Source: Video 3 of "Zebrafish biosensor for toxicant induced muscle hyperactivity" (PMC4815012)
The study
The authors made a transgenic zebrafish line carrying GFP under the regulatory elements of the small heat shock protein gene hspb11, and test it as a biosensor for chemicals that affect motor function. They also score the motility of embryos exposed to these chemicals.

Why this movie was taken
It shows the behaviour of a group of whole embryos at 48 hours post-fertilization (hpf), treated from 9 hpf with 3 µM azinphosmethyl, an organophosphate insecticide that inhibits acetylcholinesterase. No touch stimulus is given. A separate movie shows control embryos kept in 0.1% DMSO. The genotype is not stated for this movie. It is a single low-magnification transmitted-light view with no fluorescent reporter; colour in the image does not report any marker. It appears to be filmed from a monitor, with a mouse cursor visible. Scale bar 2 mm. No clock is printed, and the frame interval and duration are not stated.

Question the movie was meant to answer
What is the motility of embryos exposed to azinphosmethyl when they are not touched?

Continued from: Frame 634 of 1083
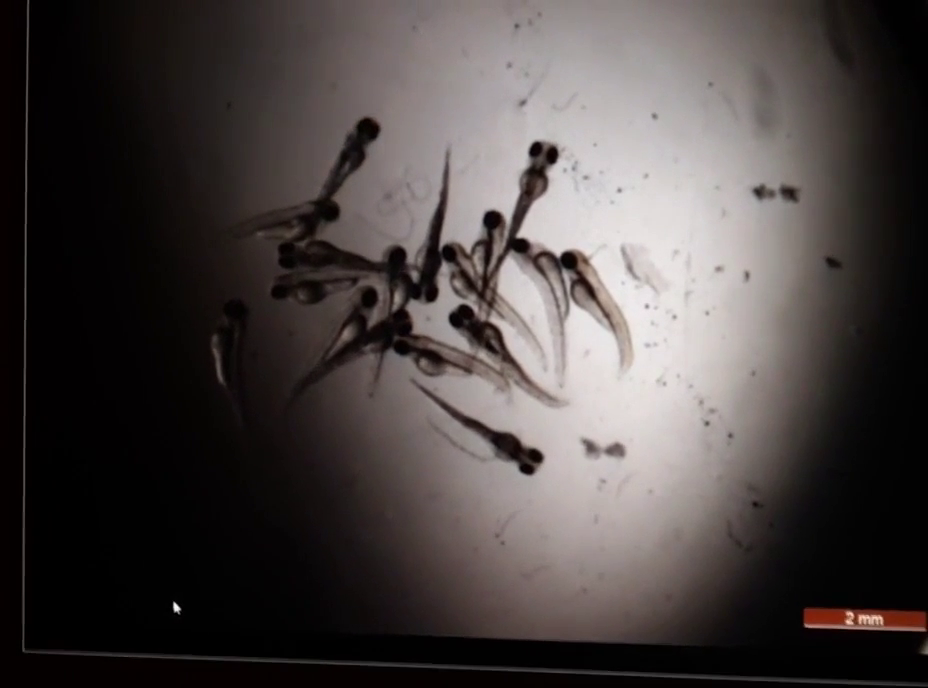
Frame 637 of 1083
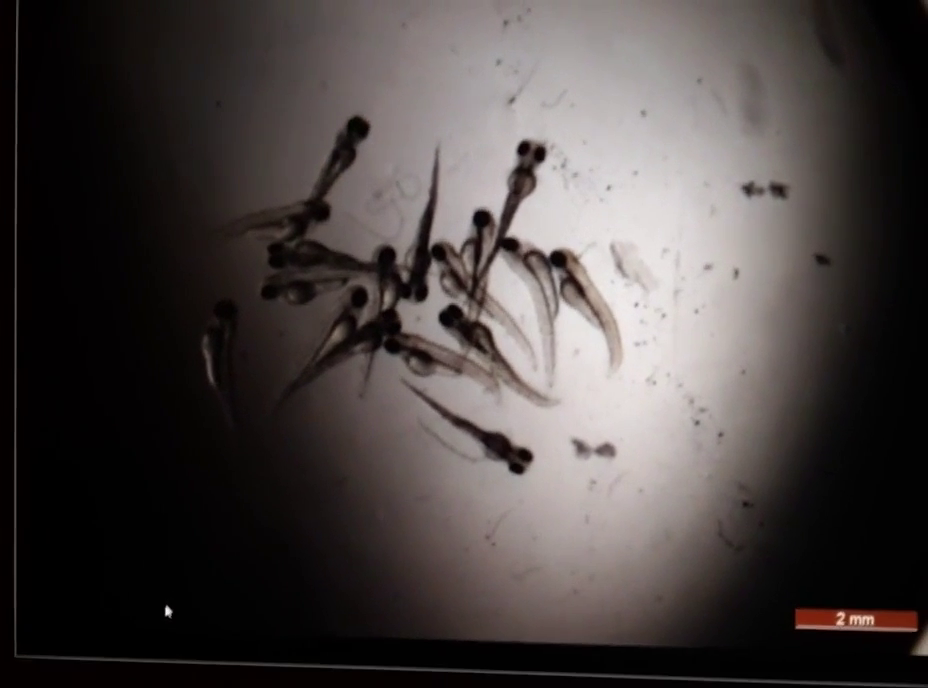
The embryos stay at rest over these three frames. No head jerks, tail beats or changes of trunk angle can be seen, and every body keeps its place relative to its neighbours. The whole group shifts slightly, but so do the scale bar and cursor, so the camera moved and the animals did not swim.

The central embryo and the lower-left one, which were active a little earlier, are now as still as the rest, so their bouts ended without leaving a lasting twitch. Motor neuron drive therefore comes in discrete bouts with silent gaps, and whatever acetylcholine lingers at their junctions is not causing visible continuous twitching. The curved right-hand pair keep their bend, which could be fixed curvature or low-level sustained contraction. So short a pause says little about bout rate, and untreated embryos would also be expected to rest at this age.

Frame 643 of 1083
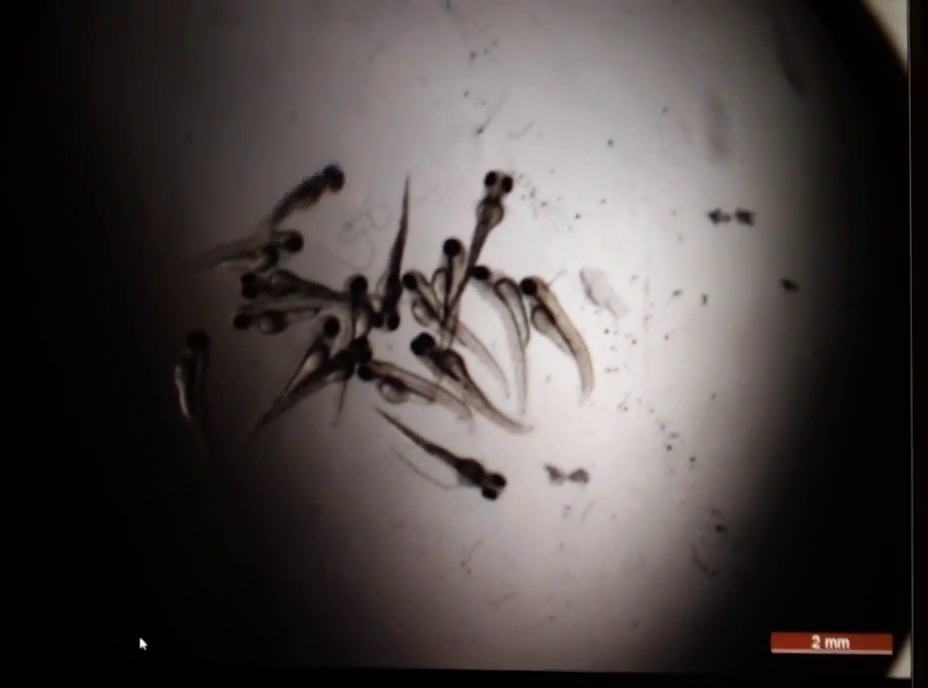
The quiet gap ends as a single embryo, the one at the top of the left cluster, begins a motor bout with no probe in view. Its trunk is still straight at frame 640. By frame 643 it is arched and smeared, and its head has dropped roughly a third of a millimetre relative to the resting neighbour just below. The other embryos are sharp and hold their relative positions, so the shared shift of the picture is camera movement and this bend is not.

A bend this abrupt fits a burst of motor-neuron drive stronger on one side of the trunk, with acetylcholine contracting that side's muscle. The drive is probably spontaneous, since no neighbour moved first, although the embryo's tail end lies against that neighbour and skin contact could have contributed. Only the onset is visible, so whether slowed acetylcholine clearance prolongs the contraction cannot yet be judged. The curved right-hand pair remain still.

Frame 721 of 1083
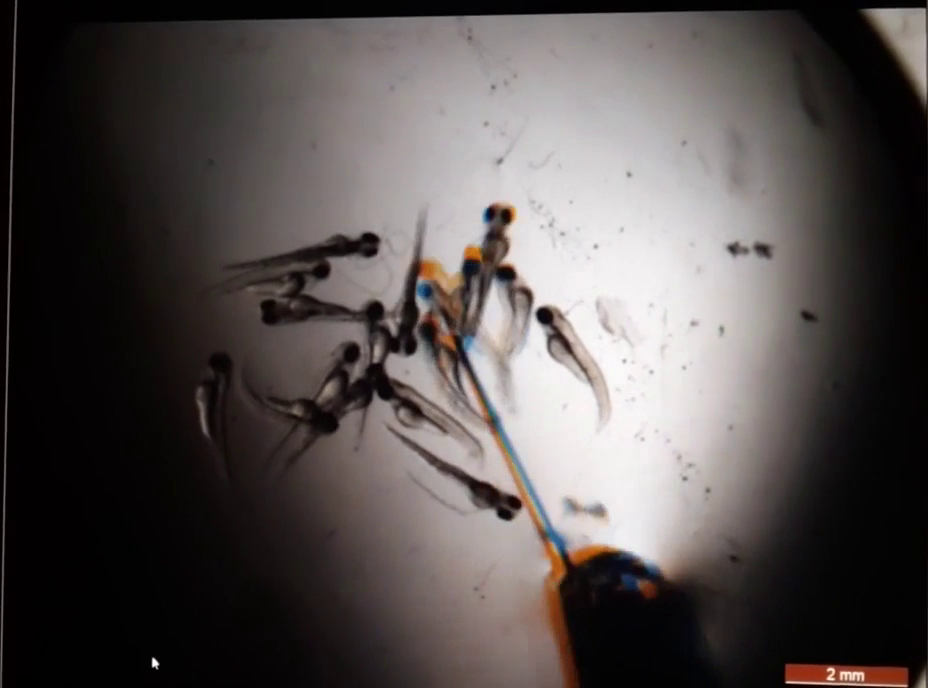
The lone bout in the upper-left embryo ends quickly: by about frame 651 its trunk is straight and sharp, lying almost parallel to its neighbour. Relaxation this prompt gives no sign that slowed acetylcholine clearance is holding the muscle contracted. The group then rests until frame 695, apart from small shifts, with essentially no motion between about frames 671 and 693. Resting bodies are then as steady as the debris, so motor drive is intermittent, not a continuous visible tremor.

The silence breaks at frame 697, about ten frames before the probe comes into view. A left-cluster embryo that had lain beside another abruptly moves forward, turns and shifts downward, its trunk curved and tail swept round. This onset cannot be touch by the tool, so internal spinal drive or contact with its close neighbours is the likely source. The bout is still running as the probe arrives, and the embryo remains curved at frame 721, through either sustained contraction or repeated bending.

The probe then sweeps into the central embryos, where pushing and swimming cannot be separated. One of the curved right-hand pair is displaced, its tail smeared, while the other keeps its bend, as expected for fixed curvature or tonic contraction. The lower-right embryo stays put with the shaft beside its head, although contact is uncertain.

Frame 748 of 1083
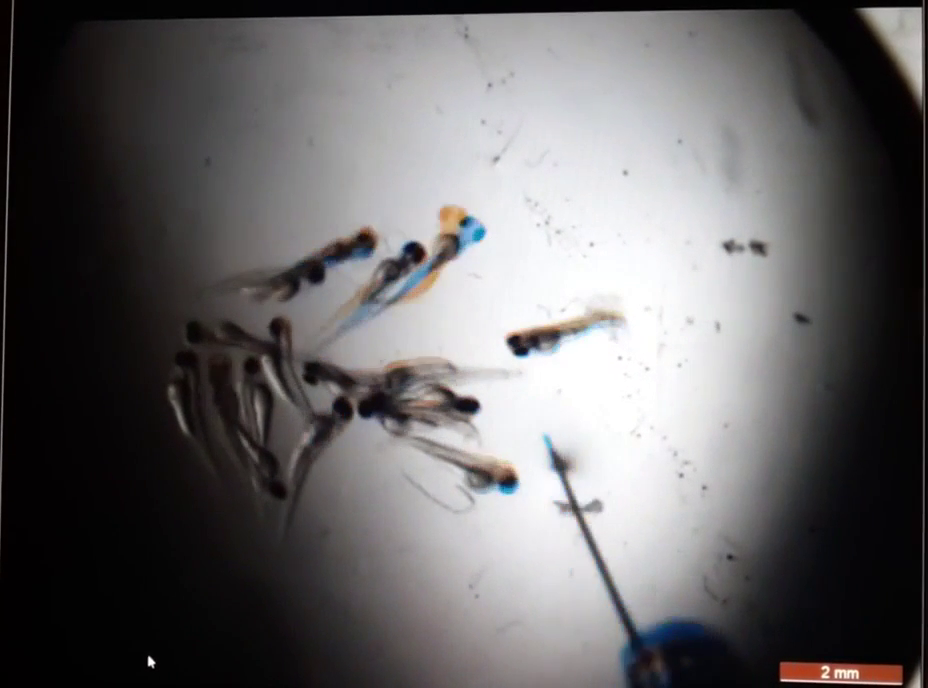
The last long-resting member of the curved right-hand pair now makes a motor bout, so its stillness was not paralysis. It holds its place as the first sweep crowds the central animals leftward, mostly by pushing. Between frames 730 and 735 it swings across as the shaft passes beside its head, so touch or water movement probably recruited its sensory neurons. By frame 739 both eyes show and its trunk, once curved downward, points away from the central group, with translucent debris overlapping the tail end. It is still smeared once the tool has left. This weakens my suggestion of fixed curvature or tonic contraction, although rolling could also hide a bend.

Its former partner is probably dragged down into the central group. At frame 748, the uppermost embryo swings its head with the tip nearly four millimetres off, while left-cluster animals and debris stay sharp, favouring active movement over flow. The lower-right embryo shifts slightly but does not escape despite shaft overlap. Responsiveness therefore remains uneven, and this stirred stretch cannot measure spontaneous motility.

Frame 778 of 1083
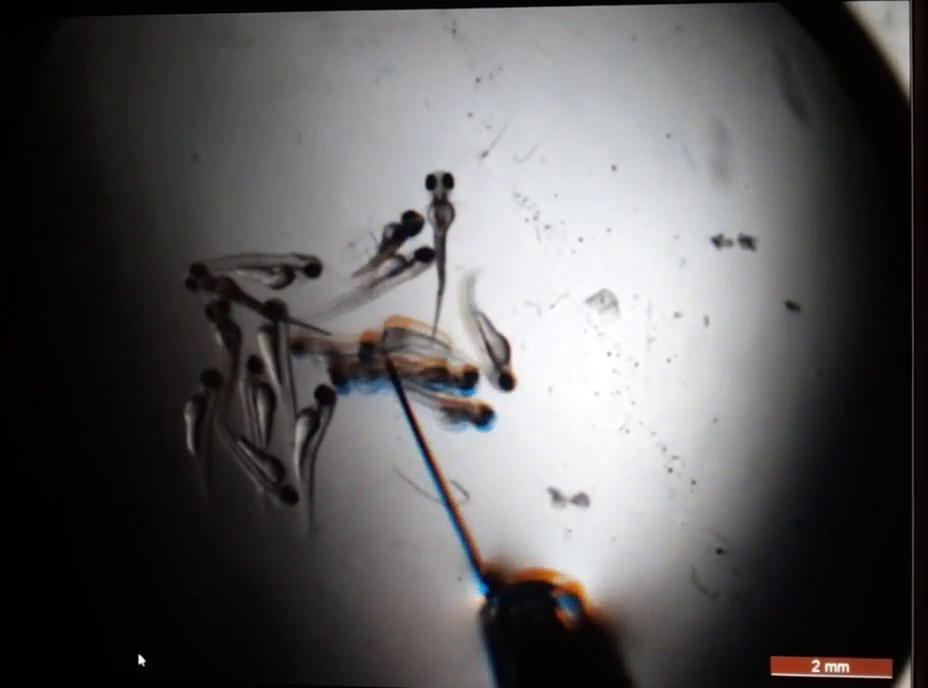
Motor bouts start and finish in animals the tool is not touching, while the embryo it pushes shows no clear escape. The uppermost embryo completes its turn, straightens as its tail smear fades, and rests with both eyes visible, so its muscle relaxed. The right-hand embryo rests, then abruptly swings head-down beside the central group with its tail bent, while the tip is more than two millimetres away. One of the overlapping upper-left pair also swims forward, leaving its partner behind, then pauses and jerks again. These bouts fit spontaneous spinal drive, although moving water may recruit skin sensory neurons.

The probe then lifts the lower-right embryo and the central animals together. The former keeps nearly the same trunk angle, so pushing explains its motion; a high touch threshold, weakness or mechanical restraint could explain the missing escape.

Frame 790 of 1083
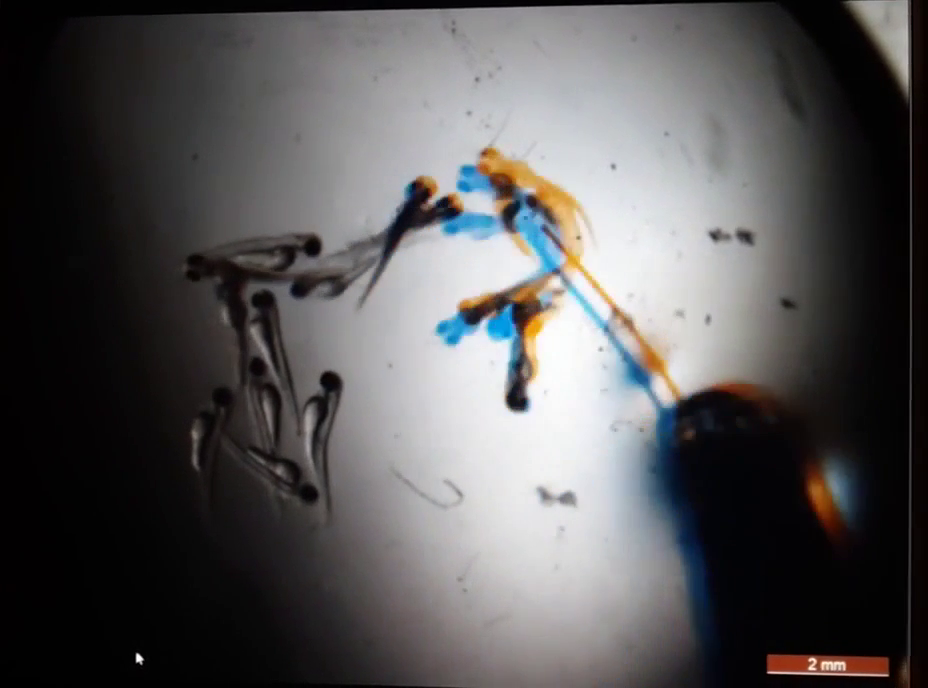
Mechanical transport dominates here, so little of this displacement can be credited to the embryos' own muscle. The probe draws the central animals up and to the right, and several finish near its tip with motion fringes offset in the same direction as the shaft's, as expected if they are being carried together. The uppermost embryo holds its straight, both-eyes-up posture until the shaft arrives, then is lost from its place among these animals; an escape within the tangle cannot be excluded.

The right-hand head-down embryo keeps its head nearly in place while its trunk swings toward vertical. Pulling on its tail end or a touch-evoked bend could explain that. The upper-central pair shifts upward and one tail sweeps round, but nearby dragging and flow make active swimming uncertain.

The lower-left embryos stay sharp and only drift slightly, without clear tail beats. Stirring therefore does not recruit every animal at once: distance, a high touch threshold or weakness could each explain their quiet.

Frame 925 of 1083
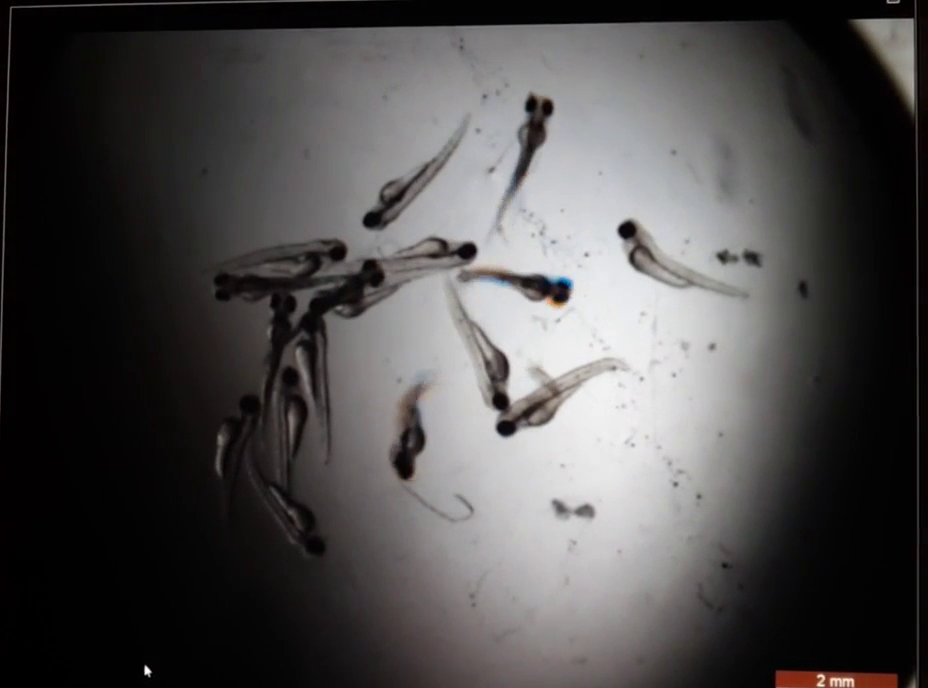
Freed from the probe, the dragged embryos generate their own movement, and bouts continue long after the tool has gone. The tool makes one more pass through the central animals at about frames 803–807 and is out of view soon after 815. Just then the embryo dropped at the upper right, which had lain straight and still, whips round and swims about 2 mm back toward the centre, so self-propulsion returns as soon as restraint ends.

One central embryo holds a tight C-bend at frame 835 but is straight by 857, so its muscle contracted strongly and then relaxed. By frame 903 an embryo in that position points the opposite way. The lowest of these embryos is the most active: it starts head-down, turns to one side, points almost upward with its tail curled, and is head-down again and still smeared by frame 925. Such repeated turning could reflect heightened excitability from slowed acetylcholine clearance. A member of the upper-left pair swims clear, and a lower-left embryo shifts repeatedly, so the quieter cluster also contracts without the probe.

The far-right embryo and the central head-down one mostly rest, so drive remains intermittent and uneven. Because several dragged animals now move well, restraint explains their earlier lack of escape better than weakness, although individual identities were lost in the tangle.

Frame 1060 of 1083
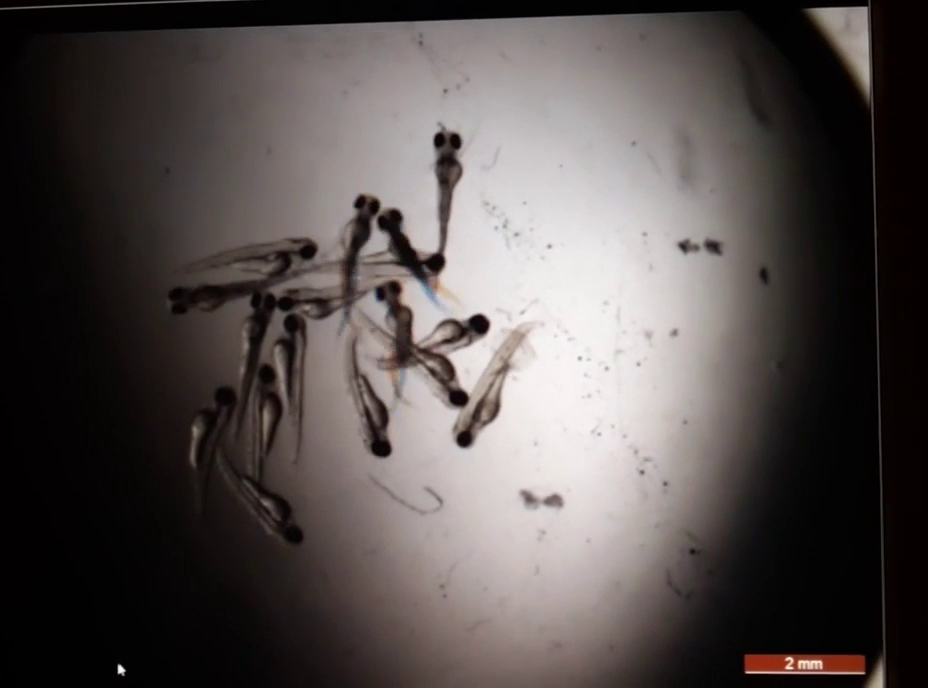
Motor drive goes on with no probe in view, and it now carries the far-right embryo, which had mostly rested, right into the central group. It holds its place until about frame 947, then advances in steps over roughly 3 mm and ends head-up among its neighbours with its tail still smeared. Weakness therefore cannot explain its earlier quiet. Because it starts well clear of other animals, internally generated spinal drive fits the onset better than contact.

The embryo above the left cluster stays sharp until it jerks violently around frame 993, then reverses direction and is still beating at frame 1060. One cluster member also turns to show both eyes. In contrast, the low embryo that had turned repeatedly straightens and rests from about frame 970, so its burst ended, while most lower-left animals stay quiet.

Activity thus passes between individuals, not into continuous convulsion. Stepwise, repeated bouts could reflect heightened excitability from slowed acetylcholine clearance, but later movers touch neighbours, and control timing is lacking.

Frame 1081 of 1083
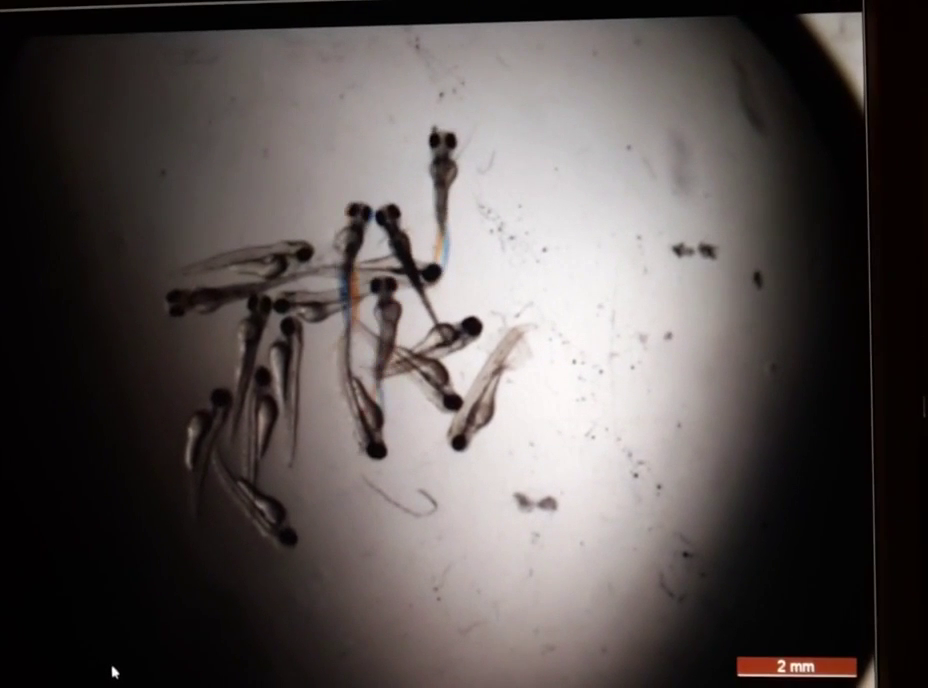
Motor drive persists to the end of the movie, but here it moves tails and trunks rather than carrying animals away. With no probe in view, four upright embryos in the upper and central group beat in short, separate bouts. The right member of the upper pair stops first, its smeared tail sharp by frame 1067. Its partner also stills, then smears again at the trunk by frame 1079. The central embryo pauses, fringes again at frames 1071 and 1077, and is largely sharp at the end, while the uppermost embryo starts flicking only its tail.

Because side-lying neighbours stay sharp, these are active muscle contractions. Repeated restarts without travel could reflect circuits or junctions made excitable by lingering acetylcholine, but weak swim drive, crowding or contact between overlapping tails would fit too. Treated embryos are therefore neither paralysed nor convulsing continuously: they twitch and move intermittently without touch. In the companion DMSO movie, embryos stay still until a tool enters, so this restlessness, long after stirring, fits hyperactive rather than ordinary motility.

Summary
Zebrafish embryos move when hindbrain and spinal circuits drive motor neurons to release acetylcholine onto trunk muscle; acetylcholinesterase normally clears it. Azinphosmethyl should slow this clearance, prolonging activation or, if receptors desensitize, causing weakness. Only frame numbers are available as times.

At frame 1, about 17 or 18 embryos lie mostly on their sides, and at least two are moving. By frame 97, about five have turned or travelled in brief bouts. A probe then enters despite the no-touch description. It is in view at about frames 135–355, 399–560 and 707–815, mixing dragging, probable touch responses and distant bouts, as at frames 298, 559 and 748. Between these periods the group can fall quiet (about frames 671–693), yet single embryos restart, as at 643 and 697. After the last stirring, one embryo turns repeatedly (about frames 835–970), another advances about 3 mm (frames 947–1060), and several beat their tails through frame 1081. Muscle repeatedly contracts and relaxes, with neither general paralysis nor continuous convulsion.

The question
Without touch, exposed embryos are hyperactive: jerks, tail beats, turns and swims break out in one animal after another, separated by rest. The best evidence comes from probe-free stretches: frames 1–133, 359–397, 640–705 and 817–1081. In three sampled probe-free stretches (25–97, 577–637 and 873–1081), some embryo moves in at least 93% of measured steps, and in about half of them at 637–705. In the companion DMSO movie, embryos stay still before the tool enters (movement in 2 of 72 steps), with straight bodies, and swim when the tool stirs them. Other work also places sustained spontaneous swimming days later, at about 4–6 days (PMC4849578).

The activity is intermittent in each animal. In the quietest stretch resting bodies are as steady as debris, so no continuous tremor is visible, although a finer or faster one could be missed. Movement during stirring cannot be counted as unprovoked, and bouts soon afterwards may be after-effects. Treated embryos are also more crowded than controls, so neighbour contact may spread bouts. Without a clock I cannot give rates. In other work, longer exposure to 6 µM, from 12 to 72 hpf, left embryos immobile with disturbed muscle (PMC3242778), so hyperactivity may precede failure.

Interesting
First, single embryos make clustered, repeated turns, then rest (about frames 835–970). Lingering acetylcholine could promote restarts, either in central circuits or at the neuromuscular junction. I am confident of the clustering but unsure of the cause. High-speed filming of isolated treated and DMSO embryos, with motor-nerve and muscle recordings, would test this.

Second, embryos beating near the end hold both eyes upward, while side-lying neighbours stay sharp (frame 1081). Posture and motor drive may be linked, through balance circuits or because beating rights the body. The link is not strict, since the far-right embryo lies on its side as its bout starts (frame 957), so I am only moderately sure. Tracking posture and bouts per animal would show which comes first.

Third, long-resting embryos later move strongly: the lower-right one at frame 559 and the far-right one after 947. Thresholds or arousal may differ, rather than muscle strength. I am fairly confident that rest was not paralysis, although identities were sometimes lost. Calibrated touch and water-pulse tests on separated embryos, with individual acetylcholinesterase assays, would test this.

